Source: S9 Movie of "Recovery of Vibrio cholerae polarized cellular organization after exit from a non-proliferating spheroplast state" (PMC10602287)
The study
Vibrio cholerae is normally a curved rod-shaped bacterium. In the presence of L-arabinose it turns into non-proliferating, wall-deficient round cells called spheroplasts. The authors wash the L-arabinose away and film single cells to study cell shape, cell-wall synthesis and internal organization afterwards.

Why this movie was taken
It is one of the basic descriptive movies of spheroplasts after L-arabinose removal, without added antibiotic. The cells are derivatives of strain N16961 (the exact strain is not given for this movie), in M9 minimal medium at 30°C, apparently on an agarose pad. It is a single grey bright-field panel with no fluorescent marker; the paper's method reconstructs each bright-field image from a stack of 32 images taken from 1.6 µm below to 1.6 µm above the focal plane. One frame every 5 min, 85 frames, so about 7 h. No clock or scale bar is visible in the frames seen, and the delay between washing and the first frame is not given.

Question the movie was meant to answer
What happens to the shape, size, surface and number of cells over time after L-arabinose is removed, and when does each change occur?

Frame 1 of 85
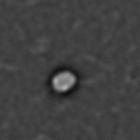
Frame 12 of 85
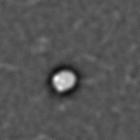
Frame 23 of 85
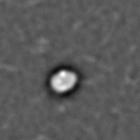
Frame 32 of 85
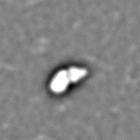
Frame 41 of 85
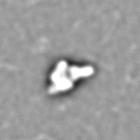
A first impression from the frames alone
The cell elongates along the same axis as its starting oval, after passing through a nearly round state. Frames: the cell starts as an oval tilted a few tens of degrees. It becomes nearly round by about frame 17, then elongates from about frame 22 along roughly the same direction. The pointed tip forms at one end of that axis (frames 25-27), and the first constriction crosses the axis (frame 29). The notes describe rounding then elongation but not this match. Inference: the spheroplast may keep a memory of its axis, through residual peptidoglycan, old polar proteins or nucleoid orientation, which resumes control when wall synthesis restarts. If so, recovery is not fully template-free. One cell could match by chance, and it may never have been perfectly round.

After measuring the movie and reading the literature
Recovering cell stretches along its starting oval's axis
A slightly oval, wall-deficient cholera bacterium never became fully round and then grew along its original long axis, but only two of the four recovering cells measured did this, so it may be chance.

What decides the question comes first: the original rod axis, old wall and wall-synthesis machinery were not seen in S9, so no cause can be tested. The test that could be run, a comparison across cells, is mixed. The starting axis predicts the growth axis in 2 of 4 cells.

A wall-deficient Vibrio cholerae cell must choose a direction when it rebuilds a rod. In S9 the first reader's match is real. The axis is 22° in frames 1-8, 22-26° at its roundest and 24-27° during elongation; the added length alone points to 25.7°. The tip forms at one end and the constriction starts at about 81° to the axis, later becoming oblique. Drift is under a pixel and other cells have other axes, so a shared imaging bias is unlikely, although the dark halo gives a somewhat different angle.

The wording 'after passing through a nearly round state' is too strong. The averaged aspect ratio stays near 1.17 or above, and a synthetic ellipse that oval has its axis recovered to about 2°. The cell swells sideways at constant length, then lengthens. Since the axis was never lost, nothing had to be remembered.

S10 agrees (-19° at the start, -11° for added growth). S8 does not: it becomes round and grows about 75° away from its start. A tidy rule, that oval cells keep the axis and round ones lose it, is weakened because S8 shortly before rounding (aspect excess 0.07) was almost as oval as S10 (0.08) and still changed direction. S28, on the usual engulfment route, was much more oval and later grew almost at right angles. In the three no-engulfment cells chance remains possible (P = 0.15 or 0.19).

The best reading is persistence of shape, perhaps amplified by curvature-following MreB, as in Bacillus (PMC5854468); that step is inference. Inherited polarity is neither shown nor excluded. In S28 old HubP foci end on a rod tip, as the paper reports, but lie about 35-45° off the early oval axis, and cells without HubP recover normally. In S7 spheroplasts keep irregular corners from blebbing, so an oval need not mark the old rod.

The paper describes elongation for S8-S10 but compares no axes in the text and figures I read. Myxococcus spores were already put to the same test, and the axis appeared random (PMC8144978). What is new is four measured cells. Ellipse fits on the authors' roughly 50 no-engulfment events (6.5% of 820) could settle whether the match is real.

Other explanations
1. Chance alignment (about 25%). For: 2 of 4 cells; P = 0.15 or 0.19 in the three no-engulfment cells. Against: S9 alone within 4° has P = 0.04 and S10 within 8° has P = 0.09.

2. Inherited memory through residual wall or old-pole material (about 13%). For: in S28 the two HubP foci hold a bearing of 32-41° from the cell centre until frame 36 and end on the tip of a rod; the paper calls the original foci static and finally polar. Against: in S28 HubP lies about 35-45° off the early oval axis, and its bearing becomes 13-19° as the cell reshapes, still off the whole-cell growth axis; ΔhubP cells recover indistinguishably; S8 and S28 do not keep their axis. S9's earlier rod axis was never filmed. In S7 spheres form by blebbing and keep off-round corners, so an oval need not point along the old rod.

3. Mechanical guidance by the agarose pad or attachment (about 8%). The S9 cell is immobile relative to the pad and could grow along its imprint. No groove at about 25° was seen by eye; this was not measured.

4. Imaging artefact: astigmatism, reconstruction or drift (about 4%). Against: axes differ between movies and drift is small. For: the halo axis differs from the body axis by roughly 5-20°.

5. Chromosome orientation: not testable in an unlabelled movie. The paper says origins align with the axis as cells begin to elongate or branch, which does not settle cause.

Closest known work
Nearest: PMC8144978 (opened at matching passages; review of Myxococcus xanthus spore germination). It poses the same test, that imperfectly round spores which kept polarity should elongate along the oval's long axis, and reports that the elongation axis 'appears random in many spores, independent of their original morphology'. Same: a slightly oval, wall-deficient sphere becoming a rod. Differs: organism and Mgl polarity system. Our mixed 2 of 4 does not contradict it. Left as new: only the measured angles in four V. cholerae cells.

PMC5854468 (opened at passages; Bacillus subtilis): MreB aligns along the greatest curvature, moves in all directions in round cells, and rods re-form locally from small bulges. A possible mechanism; no starting-oval versus growth-axis comparison in the passages read.

PMC4401780 (opened): V. cholerae spheres after beta-lactams; nothing on elongation axis in the passages found.

PMC3240611 (fission yeast spheroplasts): listing only, not opened.

Kawai 2014 and Billings 2014 were seen only as references; a search for Billings did not return it.

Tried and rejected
- Shared optical axis: rejected, because cells in four movies have different axes.
- Loss of the axis in S9's round phase: rejected by fits and a synthetic control.
- Dark-halo fits gave 31-44° in S9 (frames 1-27) at lower aspect ratio. The bright body was preferred because the halo is thick and unevenly shaded; this is a judgement, not a test.
- Stage drift explains most S8 translation: cell and background both move about 7 px. Rolling of the S8 cell could not be excluded.
- A clean round/oval rule: weakened, because S8 (excess 0.07) and S10 (0.08) were about equally oval shortly before growth but behaved differently.
- S28: oval at 70-80°, later growth at -10 to -21° after engulfment. Counted as a non-match.
- S29: coarse, loose cells on the failed-engulfment route.
- The S10 neighbour is cut by the frame edge, so it was not measured.

